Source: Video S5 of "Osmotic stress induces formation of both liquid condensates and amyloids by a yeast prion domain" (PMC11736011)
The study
The authors overproduce fluorescently tagged pieces of the yeast translation termination factor Sup35 in living Saccharomyces cerevisiae, expose the cells to hyperosmotic stress, and examine the physical state of the protein assemblies.

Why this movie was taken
It is one of a set of photobleaching (FRAP) recordings comparing different Sup35 assemblies. The cells lack pre-existing prions ([psi- pin-]) and overproduce the Sup35 prion domain fused to GFP (Sup35N-GFP; 24 h in 100 µM CuSO4). They were then put in 1 M KCl (1 h in the video legend, 30 min in the related figure legend). The legend's heading says Sup35N-GFP but its text once says Sup35NM-GFP. The single grey channel is GFP (488 nm excitation), showing where the fusion protein is. A spot in an assembly is bleached with a high-power laser: 20 frames before, one bleaching frame, 400 frames after, 0.518 s apart as acquired. No clock or scale bar is visible in the frames supplied.

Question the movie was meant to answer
What happens to fluorescence in the bleached spot over time, and how much, if any, returns?

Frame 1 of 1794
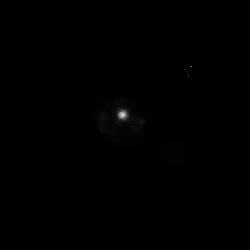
The yeast cell has gathered most of its visible Sup35N-GFP into one large, round assembly, about one-seventh as wide as the cell. The assembly shines far above everything else, but it is not the cell's only pool: several much fainter patches sit around the periphery of the same cell, probably smaller or out-of-focus assemblies, within a dim cytoplasm. Together these hold roughly 35-45% of the cell's fluorescence in this optical section. A separate neighbouring cell is barely above background. Full-length Sup35 (eRF3) is a GTPase that works with Sup45 to release finished proteins at stop codons. Its N domain, rich in glutamine and asparagine, is dispensable for termination but drives self-assembly, and in other work it forms either heritable amyloid or, under hyperosmotic stress, liquid condensates (PMC13566377). This strain began without [PSI+] or [PIN+] templates, so the assembly probably arose from copper-driven overproduction together with 1 M KCl, which draws water out of the cell and crowds its proteins.

Bleaching will test whether molecules in the assembly can move. Liquid-like contents should mix and refill the spot from unbleached neighbours, whereas a gel or amyloid would hold its bleached molecules in place. If the whole assembly is bleached, the peripheral patches and cytoplasm are the only supply in view. The assembly shows no bleached gap, consistent with the pre-bleach state. Its round outline alone cannot distinguish liquid from solid, and its fine mottling may be noise.

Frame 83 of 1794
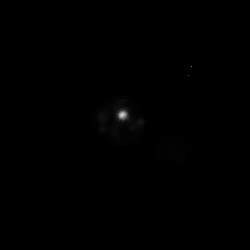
The assembly holds a steady amount of Sup35N-GFP at this stage. It keeps its position, size and overall brightness, and the surrounding cytoplasm stays almost dark. No net growth, dissolution or splitting is visible, and the imaging light itself causes no obvious fading, so the later bleach will be measured against a stable baseline. If the movie's frames are spread evenly over the recording, this interval covers roughly the 10 s before the bleach.

The fine mottling inside the assembly rearranges from frame to frame without any patch persisting or travelling, which supports reading it as detector noise and compression rather than flowing subdomains. The steady outline does not show that the protein is immobile: molecules in a liquid condensate could be mixing internally, or exchanging in balance with the dilute cytoplasmic pool, and look just the same while all of them fluoresce. Only the bleached mark can separate these from a fixed network.

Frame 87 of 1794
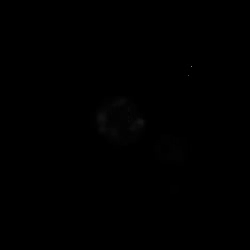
The assembly's Sup35N-GFP has lost its visible fluorescence, almost certainly because the laser destroyed its fluorophores; the protein itself should still be there, unseen. The signal vanishes within about one acquired frame (roughly 0.5 s if frames are evenly spread), when the bleach is due, leaving only about 2% of the starting brightness. Dissolution is unlikely, since it would send bright protein into the cytoplasm, and no such flush appears. The faint patches at the periphery of the same cell keep nearly all their fluorescence, so the loss is local.

No bright part of the assembly is left, rather than a bleached spot beside an unbleached remainder. If the darkness is real, internal mixing would only shuffle dark molecules, and recovery would need fluorescent Sup35N-GFP from the rest of the cell. That supply is limited but not negligible: roughly 40% of the fluorescence the cell had before the bleach is still there. But this may be the bleaching frame itself, whose readout can be unreliable, so the next frames must show how much was bleached. Nothing here yet distinguishes liquid from solid.

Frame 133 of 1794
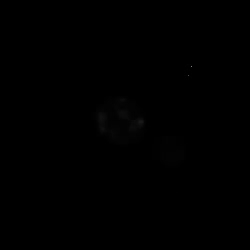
The assembly's site begins to regain fluorescent Sup35N-GFP within seconds, though it stays mostly dark for the first 5-6 s after the bleach (if frames are evenly spread). Its centre climbs from about 2% to 6% of the starting brightness. This settles the doubt left earlier: the loss is real bleaching, not just an unreliable bleaching frame, and it took essentially the whole visible assembly.

The returning signal is a haze somewhat broader than the original assembly and still dimmer than the brightest peripheral patches. Meanwhile the rest of the same cell loses several per cent of its fluorescence, most clearly at the edge of the cell nearest the assembly, and the cell's total stays nearly level. The simplest reading is that unbleached molecules are moving in from nearby cytoplasm. GFP returning from a reversible dark state could contribute, but it would raise the total. Part of the haze's shape may be compression.

Most of the bleached protein is not yet replaced. With no bright remainder to mix in, even a liquid assembly would have to wait for molecules to arrive from outside, so internal mobility remains untested.

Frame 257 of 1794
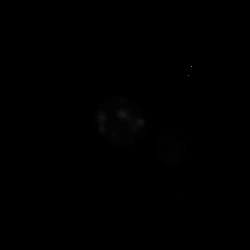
The assembly is steadily regaining fluorescent Sup35N-GFP. Over about 15 s (if frames are evenly spread) its centre doubles, from about 6% to 12% of the starting brightness, and the haze draws together into a compact patch about as wide as the original assembly. It overtakes the peripheral patches of the same cell about 9 s after the bleach and is clearly brighter than them by 20 s. The main peripheral patches stay roughly level while the cell edge nearest the assembly goes on dimming, so a general brightness change is not the cause.

Fluorescent molecules are probably joining the assembly from the surrounding cytoplasm, with the near side giving up protein first. Unbleached parts above or below the focal plane could also mix in, and GFP returning from a dark state could contribute. Newly made GFP is less likely, since it generally takes minutes to mature. Most of the assembly's protein has not been visibly replaced. Scarce supply or immobile protein could each explain that.

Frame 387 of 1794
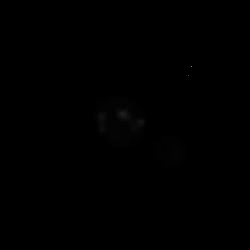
The assembly goes on regaining fluorescent Sup35N-GFP, more slowly than before. Over roughly 16 s (if frames are evenly spread), ending about 36 s after the bleach, its centre rises from about 12% to 15% of the starting brightness. The rest of the same cell loses about 7% of its fluorescence meanwhile, while the cell's total changes by only about 2%. That pattern fits Sup35N-GFP moving from the cytoplasm and peripheral patches into the assembly better than imaging light bleaching everything.

A rise lasting this long, with no rise in the cell's total, makes GFP's return from a dark state less likely as the main source. Protein entering a stiff assembly from outside might light its rim first, whereas this patch is brightest at its centre, but blur and compression make that weak evidence.

Most of the bleached protein has not been visibly replaced, and whether slow exchange, immobility or scarce supply limits recovery is still open.

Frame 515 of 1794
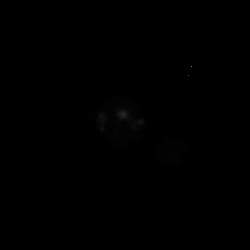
The assembly keeps gaining fluorescent Sup35N-GFP at a slow, even pace. Over about 16 s (if frames are evenly spread), reaching roughly 52 s after the bleach, its centre rises from about 15% to 17% of the starting brightness. The rise is gradual with no burst, and the rest of the same cell, including its peripheral patches, fades by about 4%.

The assembly now stands at more than twice the brightness of the peripheral patches and far above the cytoplasm, so simple refilling of the cytoplasm is not enough to explain it. The bleached assembly is probably still there and still concentrating fluorescent protein, drawing it from the rest of the cell. That does not make it liquid: a condensate can take up dissolved molecules, but amyloid can also add them at exposed fibre ends. Slow focus drift, bringing less-bleached parts into view, could also contribute.

Most of the bleached protein remains visibly unreplaced. Because bleaching left the cell only about 43% of its fluorescence, full recovery was never possible, so scarce supply accounts for part of the shortfall.

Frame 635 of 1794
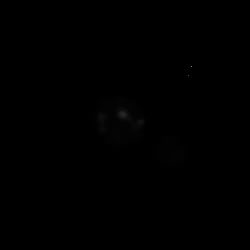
The assembly is still taking up fluorescent Sup35N-GFP. Over about 15 s (if frames are evenly spread), ending roughly 67 s after the bleach, its centre brightens by about a tenth, from 17% to 19% of the starting level, which is well beyond the flicker between frames though too gradual to catch by eye. The assembly stays at the same site. One peripheral patch of the same cell dims noticeably, and the rest of the cell loses about as much fluorescence as the assembly gains.

That balance suggests redistribution: molecules leave the cytoplasm or smaller assemblies and are captured here. Recovery has slowed since the first 20 s but has not stopped, so neither the supply nor the sites able to exchange are used up.

The assembly remains far below its pre-bleach level after more than a minute. Slow exchange, an immobile fraction and a shrinking supply could each contribute, and with nearly the whole assembly bleached the centre's brightness alone cannot separate them.

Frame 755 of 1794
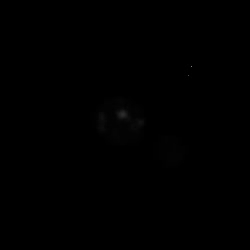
The assembly goes on adding fluorescent Sup35N-GFP. Over about 15 s (if frames are evenly spread), ending roughly 81 s after the bleach, its centre brightens by about a tenth again, from 19% to 21% of the starting level, and it stays at the same site. The rest of the same cell shows no measurable loss over this short interval, so the source is less clear here than before.

Slow arrival from the cytoplasm remains the likeliest explanation, since the protein has been moving that way since the bleach, but a slight focus change could add to this step. The patch is now about as wide as the original assembly, as expected if molecules are spreading through the old structure rather than building a new focus beside it.

Most of the bleached protein remains visibly unreplaced. Immobility and scarce supply are still not fully separated, but continued uptake shows that the assembly is not closed to exchange.

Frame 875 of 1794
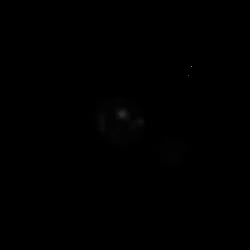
The assembly is gaining little fluorescent Sup35N-GFP in this interval. Over about 15 s (if frames are evenly spread), ending roughly 96 s after the bleach, its centre rises by only about 2%, within the flicker between frames, although the assembly as a whole gains about 5%. It stays at the same site. The more angular outline at the end appears abruptly and is probably compression rather than protein rearranging.

About three quarters of the return so far came in the first 50 s or so, yet the last 45 s brought the centre from about 17% to nearly 22% of its starting brightness. Recovery is therefore slowing, but it has not clearly levelled off. A peripheral patch of the same cell fades again, consistent with the rest of the cell continuing to give up protein.

The persistent, compact patch shows no sign of the assembly dispersing. Most of its bleached protein remains visibly unreplaced. A slowing curve is expected as the supply shrinks, and would also appear if part of the protein were immobile.

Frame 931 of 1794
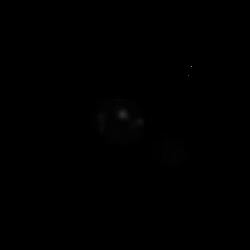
The assembly changes little over these 7 s (if frames are evenly spread), reaching roughly 103 s after the bleach. Its centre is about 22% as bright as at the start, and any gain is close to the flicker between frames. The interval is too short to show a plateau, since the slow climb so far would add only about one percentage point. The angular outline seen earlier has smoothed away, and the fine bands that appear abruptly in the latest frame are probably compression rather than protein separating into layers.

The fair comparison is with what the cell had left to give. About 43% of its fluorescence survived the bleach, so a freely exchanging assembly could regain at most about that share, and this one has reached roughly half of it. In the companion recordings of the same series, at the same time, a Sup35NM-GFP condensate had reached about 62% of its starting brightness, with about 73% of the cell's fluorescence surviving, and a [PSI+] amyloid aggregate under 10%, with about 62% surviving. This assembly therefore exchanges more than that amyloid and more slowly than that condensate. Bleaching a whole structure tests exchange with its surroundings rather than internal mixing, and recovery of this kind cannot by itself prove a liquid (PMC9758202).

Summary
Sup35's glutamine- and asparagine-rich prion domain drives self-assembly. In this prion-free yeast cell, copper-induced overproduction and 1 M KCl probably packed more than half of the visible Sup35N-GFP into one round assembly. The rest lay in the cytoplasm and in fainter patches around the periphery of the same cell. Times assume evenly spread frames.

The assembly held steady for about 10 s, then fell to about 2% of its brightness within about one acquired frame. The laser most likely destroyed its fluorophores and left the protein in place. Fluorescence then returned at the same site, as a broad haze for the first few seconds and afterwards as a patch as wide as the original assembly. It kept rising, ever more slowly, to the end of the recording about 207 s after the bleach. Over the same time the rest of the cell lost about a third of its fluorescence, close to the amount the assembly gained, while the cell's total stayed nearly constant. Sup35N-GFP was therefore probably redistributed from the cytoplasm and peripheral patches into the assembly.

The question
The bleached assembly's centre regained fluorescence slowly and in part. It stood at about 6% of its starting brightness at 5-6 s (frame 133), 12% at 21 s (257), 17% at 52 s (515), 22% at 103 s (931) and 29% at the end. Half of the final return had come by about 40 s, and no plateau was reached. These figures assume a linear display.

Full recovery was impossible, because the bleach destroyed about 57% of the cell's visible fluorescence. Measured against the 43% left to share, the assembly regained about two thirds by the end. The movie thus shows real exchange with the rest of the cell. In the companion recordings, a Sup35NM-GFP condensate ended at about 67% of its starting brightness (73% of the cell's fluorescence available) and a [PSI+] amyloid at about 10% (62% available). This assembly falls between them. The video's legend calls the recovery fast; here it takes tens of seconds to minutes. Because essentially the whole assembly was bleached, the movie does not test internal mixing and cannot by itself prove a liquid state, a known limit of this kind of FRAP (PMC9758202).

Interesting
1. The assembly gains about what the rest of its cell loses, and the cell edge nearest to it dims first, within about 20 s. The assembly may be drawing on nearby cytoplasm before more distant patches. Confidence is moderate for redistribution and low for the order, since compression distorts faint signals. Bleaching everything except one peripheral patch would trace where its protein goes.

2. The patch brightens from its centre with no bright rim, and its width matches the original assembly, whereas the [PSI+] aggregate's faint return is a broad haze wider than the original focus. Incoming Sup35N-GFP may penetrate this assembly. Confidence is low, because blur could hide a rim and unbleached protein could mix in from above or below. Bleaching half an assembly and imaging in three dimensions would test this.

3. One assembly dominates a cell that also holds fainter patches, and the patches shrink in brightness as the bleached assembly refills. This may be only exchange of bright for dark molecules, or the patches may truly be losing protein to the larger assembly. Confidence is low, because bleached protein is invisible. A second, unbleached label on Sup35N would separate exchange from growth.

